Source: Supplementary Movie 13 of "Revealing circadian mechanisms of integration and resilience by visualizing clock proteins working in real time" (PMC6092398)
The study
The authors use high-speed atomic force microscopy (HS-AFM) on purified cyanobacterial (Synechococcus elongatus) clock proteins to examine how KaiA interacts with KaiC hexamers, and whether this depends on KaiC phosphorylation at S431 and T432.

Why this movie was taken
It is one of a set of four KaiC phospho-mimics. This one is KaiC-DE, mimicking KaiC phosphorylated at both sites (pS/pT). Hexamers are immobilised on AP-mica (silane-treated) with the C-terminal (CII) side up, and KaiA is in the solution (1 µM, no ATP, according to the matching figure). There are no cells and no fluorescence: the orange scale shows height, brighter being taller. KaiA on a hexamer is scored as a bright spot. Single panel, opening with a title card; 10 frames per second, printed clock 0 to 9.9 s. The scale bar, dim behind the title, appears to read 25 nm.

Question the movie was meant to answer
Does KaiA interact with this KaiC phospho-mimic, and if so, where, how often and for how long?

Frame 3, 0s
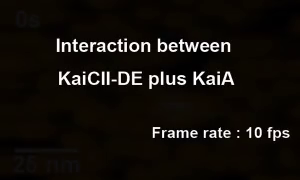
The system is the central post-translational oscillator of the cyanobacterial clock, reduced to two purified proteins. KaiC is a hexamer of two stacked rings, CI and CII, and its phosphorylation state marks the time of day. From other work, KaiA dimers bind the C-terminal tails that extend from CII. By drawing out the adjoining A-loops, KaiA favours autophosphorylation, at T432 first and then S431. Once S431 is phosphorylated, KaiB can assemble on CI and sequester KaiA, and KaiC then dephosphorylates.

KaiC-DE freezes this cycle at the doubly phosphorylated stage, because acidic residues replace S431 and T432 and cannot be added or removed as phosphates. With no ATP or KaiB here, the experiment isolates one step: whether free KaiA still visits the exposed CII face of a KaiC that resembles the peak of phosphorylation, and how long it stays. A visit should appear as a transient gain in height on a hexamer, while weak affinity should give rare or brief visits.

At 0 s the title covers a heavily dimmed height map, where only faint, patchy relief shows through. Neither individual hexamers nor bound KaiA can be identified, so initial occupancy is unknown. KaiA is already in solution, so this is probably ongoing exchange, not the start of binding.

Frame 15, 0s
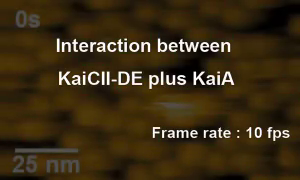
No molecular time has passed: the printed clock still reads 0 s and the dimmed image is simply being revealed, so the growing contrast is not KaiA arriving. The height map now shows KaiC-DE as a crowded layer of rounded particles, each roughly 8-10 nm across by the scale bar, about right for single hexamers, with low gaps between them that are probably bare substrate.

One site near the centre of the layer stands clearly above its neighbours and is best read as a KaiA dimer already on the CII face of a hexamer. This updates the earlier note: at least one candidate visit is under way at the start, and the other visible hexamers lack comparable height, so occupancy looks low, though the title hides some of them. The tall feature is smeared sideways, perhaps because KaiA moves on flexible C-terminal tails as the tip passes. A loosely held contaminant could look similar, and a single image says nothing about dwell time.

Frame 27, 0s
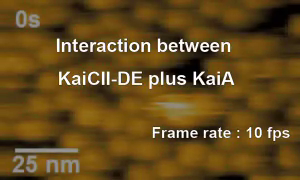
The proteins have not moved on: the clock still reads 0 s and the same height map is only being uncovered, so neither KaiA binding nor release can be inferred from this interval.

The clearer view strengthens the low-occupancy reading. KaiC-DE hexamers that can be seen outside the lettering have similar, modest heights, and only the one central site rises well above them. Its extra height is uneven, with a sharp, streaked crest over a broader, lower shoulder. Because the tip builds each image line by line, such streaks suggest that the tall object shifts between neighbouring scan lines, within a single 0.1 s frame. That would fit a KaiA dimer loosely tethered to flexible CII tails, though tip drag or a weakly stuck contaminant remains possible. Whether it leaves, and whether KaiA returns to this hexamer, must come from later scans.

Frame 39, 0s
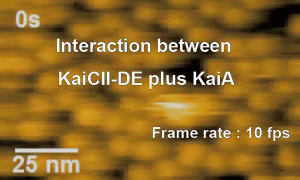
The KaiC-DE and KaiA molecules are still at the same instant: the clock stays at 0 s and every hexamer and gap keeps its place while the view brightens, so this interval contains no binding, release or movement.

At nearly full contrast, the tall site's compact core is about as wide as one hexamer, which fits a single KaiA dimer on one CII face. Its thin streaks, however, reach over neighbouring hexamers, up to roughly 35 nm end to end. That is too wide for one KaiA sitting still, so it probably reflects a mobile molecule being dragged or displaced by the tip. The earlier assignment to one particular hexamer should therefore be held loosely, because in such a crowded layer KaiA could be touching the tails of an adjacent hexamer. The other visible hexamers still lack comparable height, so the starting point is one candidate visit of unknown age.

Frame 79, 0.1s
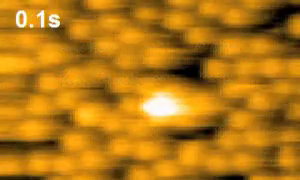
The candidate KaiA is still on the KaiC-DE layer one scan later and is now held more steadily. The loose streaks have drawn together into a compact, rounded peak, so the molecule probably stayed put while the tip crossed it. Its summit stands well above neighbouring hexamers, beyond what the end of the title fade explains, but the height scale is saturated there.

The peak lies about 5 nm to one side of the earlier crest, while surrounding hexamers keep their places, so the tall molecule moved rather than the layer. That is about half a hexamer width, which would suit KaiA pivoting on a flexible CII tail or engaging a neighbour's tail. Release and rapid rebinding between scans is also possible, so two sightings do not prove one continuous visit.

With the title gone, the hexamers it hid show only modest height. Occupancy is therefore one clear candidate among dozens of hexamers, which strengthens the low-occupancy reading.

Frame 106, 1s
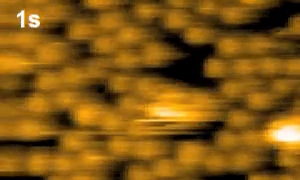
The candidate KaiA kept its place on the KaiC-DE layer from 0.1 to 0.9 s, then became less prominent by 1 s as a second tall site appeared over hexamers at the edge of the field. The central peak repeatedly frayed into streaks and reformed within about one hexamer's width, so the steadier hold noted at 0.1 s came and went. This suits a mobile but retained KaiA, though sampling cannot exclude quick release and rebinding.

At 1 s, a reduced, streaked crest remains at the centre, so KaiA may be detaching, lying lower or being displaced by the tip; complete release is not shown. The new peak is probably another KaiA arriving from solution, but one molecule hopping nearly 50 nm, about five hexamers away, cannot be excluded. A short tall streak elsewhere at 0.3 s lasts one scan, and it and the isolated line-wide streaks probably reflect mobile protein or tip instability, not visits. The layer looks lower overall, so the apparently wider gap does not by itself show KaiC loss.

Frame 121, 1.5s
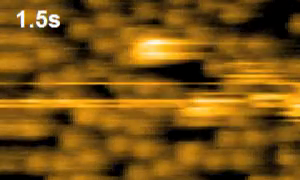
The central KaiA candidate has left the KaiC-DE layer, and another tall molecule has settled on different hexamers. The central peak recovered at 1.1 s, so its weakening at 1 s was not yet release. By 1.2 s it was gone, exposing hexamers of ordinary height. That reversible loss over an intact layer supports a bound KaiA rather than a fixed defect, with an apparent visit of at least 1.1 s if no unseen exchange occurred.

The recovered central peak coexisted with the edge peak, which argues against the earlier suggestion that one molecule hopped between them. The edge peak lasted to about 1.3 s and had nearly vanished at 1.4 s, when a new one appeared beside the large gap, roughly 25 nm from the original site. It is still there at 1.5 s, but its split crest suggests a mobile molecule. It could be KaiA from solution or one that relocated. The streaks at 1.3 and 1.5 s may be loosely held protein or tip instability, so they are poor evidence of further binding.

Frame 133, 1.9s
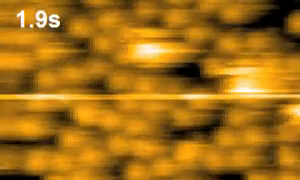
KaiA now appears to occupy the KaiC-DE layer at up to three places at once, so occupancy is still low but clearly above the single candidate at the start. The molecule beside the large gap is seen in every scan from 1.4 to 1.9 s, an apparent visit of at least 0.5 s, while its crest splits, rounds up and shifts within about a hexamer's width.

A second tall site forms across the gap by 1.6 s and persists to 1.9 s. Some of the 1.5 s streaks lay over these same hexamers, so I dismissed them too readily: they may have been KaiA beginning to engage. Its double crest could be one mobile dimer or two close neighbours. A third, at the field edge, is also present throughout but cut off.

By contrast, a lower patch at 1.5 s is gone by 1.6 s, leaving ordinary hexamers, probably a failed or very brief contact. The whole layer looks taller at 1.9 s, a height-scale shift rather than more binding.

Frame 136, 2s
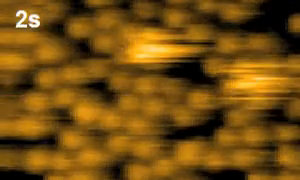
KaiA holds on at two of the three sites but appears to have left the third, so occupancy of the KaiC-DE layer turns over within a single 0.1 s scan. At the field edge, the tall molecule is replaced by relief of ordinary hexamer height. This is probably release, although KaiA could have slipped just out of view, and one scan cannot rule out the kind of recovery seen at the central site at 1.1 s.

The molecule beside the large gap remains, extending its apparent visit to at least 0.6 s. Across the gap, the candidate's tall double crest has broken into several lower streaks over the same hexamers, which fits KaiA loosening or swinging on CII tails, or being pushed by the tip; it is not yet release.

The whole layer reads lower again, reversing the height-scale shift at 1.9 s, so only losses relative to neighbouring hexamers count. Hexamers reappear intact where the line-wide streak crossed, confirming that it was not binding.

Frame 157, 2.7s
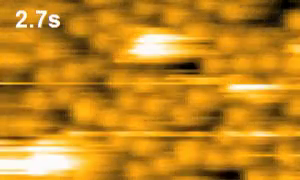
KaiA stays on KaiC-DE at two neighbouring sites for about a second or longer, while contacts elsewhere are much briefer. The molecule beside the large gap appears in every scan from 1.4 to 2.7 s, an apparent visit of at least 1.3 s unless KaiA exchanged unseen. Across the gap, the loosening at 2 s was not the start of release: the peak regathered by 2.1-2.3 s and was strong at 2.5 s. By 2.7 s only a thin streak remains between exposed hexamers, so KaiA may now be leaving or being swept by the tip.

Another site rises at 2.5 s and has no peak at 2.4 or 2.7 s, probably a short encounter. A broad tall feature lies over hexamers at the opposite field edge at 2.6 s and larger at 2.7 s. It could include new KaiA, but its clipped width of roughly 35 nm also suits several molecules or a loose aggregate. The whole layer reads higher at 2.7 s, so that is not general binding. With no ATP present, these dwell differences probably reflect reversible tail contacts rather than phosphorylation turnover.

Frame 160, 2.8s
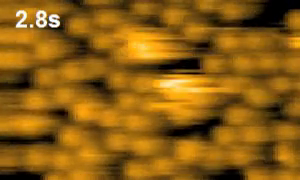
KaiA has left the hexamers it held across the gap, and tall protein now engages KaiC-DE on a third side of the same gap, about 27 nm away. The first hexamers are back at ordinary height, so the thin streak at 2.7 s was the end of that visit, at least 1.1 s since 1.6 s. The new contact is a streaked crest about one hexamer's width from the central site vacated at 1.2 s. One KaiA may have moved, or one left and another arrived within a single 0.1 s scan; the jump spans nearly three hexamers, too far for swinging on a single tail, so separate molecules or a brief release and recapture are more likely.

On the original side of the gap, KaiA probably remains, making at least 1.4 s since 1.4 s. Its peak is weaker even relative to neighbouring hexamers, so it may be loosening, although the whole layer also reads lower.

The broad mass at the field edge has vanished, leaving ordinary hexamers and gaps. Seen in only two scans and spanning several hexamers, it was more likely a passing aggregate or cluster than a single KaiA visit.

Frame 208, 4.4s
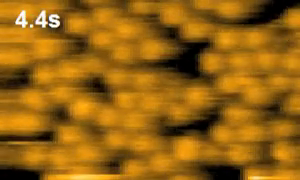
KaiA has left the sites around the large gap, and the KaiC-DE beneath looks intact, so this phospho-mimic binds KaiA reversibly. On the hexamers engaged at 2.8 s, KaiA is tall through 3.1 s, skewed sideways at 3 s, and gone by 3.2 s, an apparent visit of 0.3-0.5 s. Beside the gap, the weakening at 2.8 s was not the start of release: the peak is strong again from 2.9 to 3.6 s and gone by 3.7 s, at least 2.2 s after it appeared. Either visit could hide unseen exchange.

The separate departures suggest two independently bound molecules. The gap's wider outline is probably uncovered by KaiA's loss, not a lost hexamer.

At 3.7-3.8 s no clear candidate remains. One then appears 20-25 nm from the gap-side site at 3.9 s, is absent at 4 s, stands again within about 5 nm at 4.1 s and is gone by 4.2 s. These are probably two very brief contacts, each under 0.2 s, though one KaiA lying low or swept aside at 4 s would look the same. At 4.4 s, only clipped tall streaks at the field edge hint at new contacts.

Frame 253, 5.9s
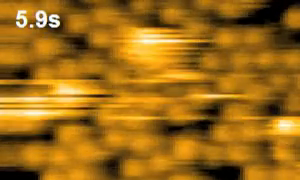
KaiA is nearly absent from the KaiC-DE layer for about a second, and then tall mobile protein lands at several places within 0.3 s. The edge contacts hinted at by 4.4 s are gone by 4.5 s. A modest central rise at 4.6 s lasts one scan, at most a very brief visit, and otherwise only clipped contacts appear at the field edge.

Between 4.4 and 4.5 s one hexamer-sized particle beside a smaller gap vanishes within a single scan, leaving bare substrate. No tall molecule stood on it beforehand. This is probably a KaiC hexamer detaching, falling apart or being pushed away, so the layer is not entirely fixed; in solution, KaiC needs ATP to form hexamers [PMC3823767].

Streaks at 5.6 s and short-lived tall masses at 5.7 s, gone a scan later, precede a mass at 5.9 s over the hexamers bordering the large gap. At roughly 20 nm wide it may be several KaiA dimers, a dragged molecule or an aggregate. The compact peak at the field edge, present from 5.8 s, better fits one KaiA. Streaks now cross the newly opened gap, where no CII face remained, so some could be loose KaiC or tip instability.

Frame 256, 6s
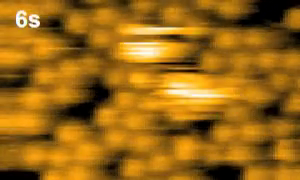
Most of the tall protein that had just landed has already left the KaiC-DE layer, while two interior sites keep or gain it. At the field edge the streaked mass is gone by 6 s, leaving ordinary hexamers and an open gap. Because part of that mass lay over bare substrate, much of it was probably loose protein or tip instability rather than KaiA on CII. The compact peak at the opposite edge, seen at 5.8 and 5.9 s, has also gone, so it was probably a KaiA visit of under 0.3 s.

The interior mass remains tall but is broken into two bands with near-background lines between them. The molecule probably swung away and returned within milliseconds, though several dimers could look similar. Roughly 25 nm away, across the gap, a second tall site has risen where only thin streaks crossed at 5.9 s. It sits on the same hexamers that carried tall protein at 2.8-3.1 s. Lower relief and open gap between the two favour separate contacts. The newcomer could be KaiA from solution or one moved from a neighbouring hexamer.

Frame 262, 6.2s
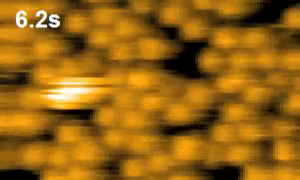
KaiA has left both interior sites, and the KaiC-DE beneath still looks intact, so these contacts were reversible and short. Both tall molecules were still present and changing shape at 6.1 s, which supports two separate contacts, and by 6.2 s ordinary-height hexamers border an uncovered gap. The second site's apparent visit was under 0.3 s; the first lasted at least 0.2 s from the 5.9 s mass. Losing both within one 0.1 s scan could be chance or displacement by the tip.

A new tall site stands at 6.2 s over hexamers beside the gap where KaiC was lost, roughly 35-45 nm from the vacated sites, after only lower streaks nearby at 6.1 s. KaiA may have been starting to engage there, arriving either from solution or from one of the vacated sites. Its streaked crest extends over part of the gap, so loosely attached protein remains possible. Tall streaks at the field edge at 6.1 s vanished by the next scan and are poor evidence of binding.

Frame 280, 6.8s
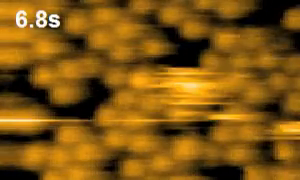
Tall protein has left the hexamer beside the smaller gap, more KaiC has gone from the layer next to it, and another tall molecule has settled on KaiC-DE bordering the large gap, roughly 45 nm away. The first site stays tall at 6.3 s and is gone by 6.4 s, a visit of under 0.3 s unless the lower streaks at 6.1 s were its start. In that same scan the particles on its outer side disappear, enlarging the gap into bare substrate that stays open to 6.8 s, while the hexamer beneath the crest remains at ordinary height. KaiA may have been swinging on that hexamer's tails, but the coincidence means that part of the tall signal could have been KaiC coming loose, or the tip may have swept both away.

The new contact begins as a thin streak at 6.3 s, while the first is still tall, favouring two molecules over one hopping. It is on the hexamers already visited at 2.8-3.1 and 6-6.1 s. It persists from 6.4 to 6.8 s, at least 0.4 s, repeatedly fraying and regathering, strongest at 6.7 s. Its lower, broken crest at 6.8 s could be loosening, but earlier recoveries make that uncertain. Clipped contacts at the field edge at 6.7-6.8 s are too new to interpret.

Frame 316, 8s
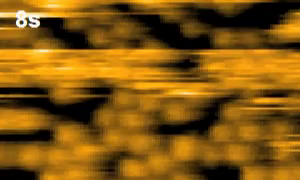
KaiA leaves the KaiC-DE bordering the large gap and makes one more short visit, after which no tall molecule stands on the interior layer until the scan becomes unstable. The loosening at 6.8 s did lead to release: the gap-side contact recovers at 6.9 s, is low and streaked at 7 s and gone by 7.1 s, an apparent visit of at least 0.6 s. A strong peak appears at 6.9 s on hexamers across the gap, roughly 28 nm away. The two overlap, favouring a second KaiA over one that hopped. This newcomer is gone by 7.3 s, a visit of 0.3-0.5 s, and ordinary hexamers remain beneath it. Other short patches at 6.9 s last one scan amid line-wide streaks and are poor evidence of binding.

At the field edge, a clipped contact is seen in every scan from 6.8 to 7.9 s, weakest at 7.5 s, so KaiA may have stayed or kept returning for about 1.1 s. One interior hexamer also stands modestly above its neighbours from 6 to 7.9 s, steadily and without streaks. It is far lower than the KaiA peaks, so it could be a hexamer sitting higher, or KaiA held flat, and is not scored as a visit.

At 7.9-8 s, raised bands span the full scan width and partly cover the gap, as expected from tip or feedback instability rather than mass KaiA binding.

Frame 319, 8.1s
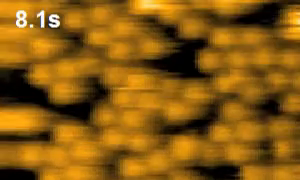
KaiC-DE remains an intact, largely unoccupied layer. The broad bands at 8 s are gone one scan later, and the hexamers they covered are individually resolved at ordinary, similar height, with the large gap open again. KaiA binding would have raised particular hexamers and could not have bridged bare substrate, so this confirms tip or feedback instability rather than mass binding and release. Some gaps look narrower, probably from the same height-baseline recovery and not from new KaiC settling.

No interior hexamer clearly carries KaiA at 8.1 s, and a thin streak near the centre is too slight to score as a visit. The streaks over hexamers toward one side have also gone, leaving normal relief. Tall protein appears only at two clipped positions on the field edge. One lies where height was already raised at 8 s, so that KaiA candidate may be persisting; the other may be newly arrived, but neither can be assigned to a whole hexamer.

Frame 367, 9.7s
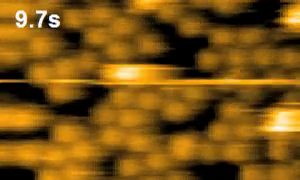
KaiA returns to the KaiC-DE layer after a quiet stretch, first near the field edge and then in the interior. The interior hexamers stay at ordinary height through 8.8 s. By 8.9 s, tall streaked protein has landed over hexamers at the edge, and it is seen in every scan to 9.7 s, weakest at 9.5 s, changing shape as it regathers into a broad peak. If one KaiA stayed, this visit is at least 0.8 s, but the site is clipped and the peak slightly wider than a hexamer, so two molecules are possible.

At 9.4 s a thin crest crosses central hexamers and is gone at 9.5 and 9.6 s. At 9.7 s a compact peak stands about 12 nm away, a little over one hexamer's width. With two empty scans between them, these are probably two separate contacts rather than one KaiA stepping to a neighbour's CII tails. The line-wide streak crosses bare gaps, so it is tip instability.

Both field-edge contacts from 8.1 s recur in every scan, favouring retained or repeatedly renewed KaiA for about 1.6 s over chance streaks.

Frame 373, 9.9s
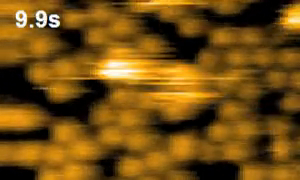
KaiA has left the field-edge KaiC-DE, while central contacts alternate between separate hexamers. The edge peak shrinks at 9.8 s and gives way to ordinary relief by 9.9 s, an apparent visit of at least 0.9 s since 8.9 s.

In the centre, tall protein disappears from its 9.7 s site and appears roughly 20 nm away at 9.8 s, on the gap-bordering hexamers already visited at 2.8-3.1, 6-6.1 and 6.4-7 s. At 9.9 s tall protein is back within about 5 nm of the 9.7 s site, with streaks still crossing the second. The two lie about two or more hexamers apart and both are raised in the last scan, so two exchanging molecules are more likely than one KaiA switching between adjacent tails, although release and rapid recapture or tip dragging would look similar.

Of the two older edge contacts, one persists, about 1.8 s since 8.1 s, and the other is only a streak. KaiC-DE thus still appears to receive KaiA visits, sparse and reversible, from single 0.1 s scans to about two seconds. The last visits are cut off, and whether this is weak binding needs the other mimics.

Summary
KaiC is the cyanobacterial clock's hexameric kinase. From other work, KaiA binds the flexible C-terminal tails of its CII ring and favours autophosphorylation. KaiC-DE holds the doubly phosphorylated stage, so this movie isolates KaiA exchange at that stage. Across 9.9 s, about 50-60 resolved KaiC-DE hexamers mostly stayed at ordinary height while KaiA candidates rose on a few. One central candidate remained to 1.1 s and was gone by 1.2 s. Two sites on opposite sides of the large gap were then occupied together, one from 1.4 to 3.6 s and the other from 1.6 to 2.7 s; a third, on another side of the gap, followed at 2.8-3.1 s. Brief contacts at 3.9 and 4.1 s and a quiet stretch to 5.5 s led to a burst of short visits at 5.9-7.2 s. The interior was then free of tall peaks until 9.4 s, while clipped edge sites were held for about a second or more. Released sites usually showed hexamers beneath, so the contacts were reversible. Their frayed crests suggest KaiA moves while tethered. KaiC itself was lost from the layer at 4.5 and 6.4 s.

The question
Yes, with limits. KaiA appears to interact with KaiC-DE, sparsely and reversibly: usually none to three candidates at once. Peaks sit over the exposed CII face, repeatedly around the large gap, but the tail contact itself is not resolved. Tail dependence is supported by the companion movie of tail-truncated KaiC with KaiA, where only one tall peak formed in 17 scans, though those were slower (1.25 per second). Apparent visits last from a single 0.1 s scan to about 2.2 s. Arrival and loss are clearest at 1.1-1.2 s (loss), 1.4-3.7 s and 6.1-6.4 s; 7.9-8 s shows instability that must not be scored. In the companion DA movie more of the layer stands tall and for longer, which suggests that occupancy depends on the mimic; scanning conditions and height scales may differ. In native mass spectrometry too, a doubly phosphorylated mimic (DD) formed less KaiA complex than AA in ATP [PMC6549140]. Unseen exchange, streaks and clipped edge sites prevent firm rates here.

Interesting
1. Visits include contacts of one or two scans and holds of 1-2 s. This could mean one-tail versus multi-tail engagement, or one random exponential process. Low confidence. Fit dwell times from many movies, and count how many tails a hexamer needs for long holds.

2. One group of hexamers bordering the large gap is visited four times (2.8-3.1, 6-6.1, 6.4-7 and 9.8-9.9 s), and the opposite side twice. KaiA might be recaptured locally, or hexamers beside bare substrate may have more accessible tails or adsorb KaiA nearby. Moderate confidence in the repeats, low in the cause. Vary hexamer density and scan direction, and track labelled KaiA.

3. A hexamer-sized particle disappeared between 4.4 and 4.5 s, and more beside another gap between 6.3 and 6.4 s, just as a tall molecule left. KaiC in solution is monomeric without ATP [PMC3823767], so hexamers may be coming apart, or the tip may push them out. Good confidence in the losses, low in the cause. Compare with and without ATP or KaiA, and at gentler force.

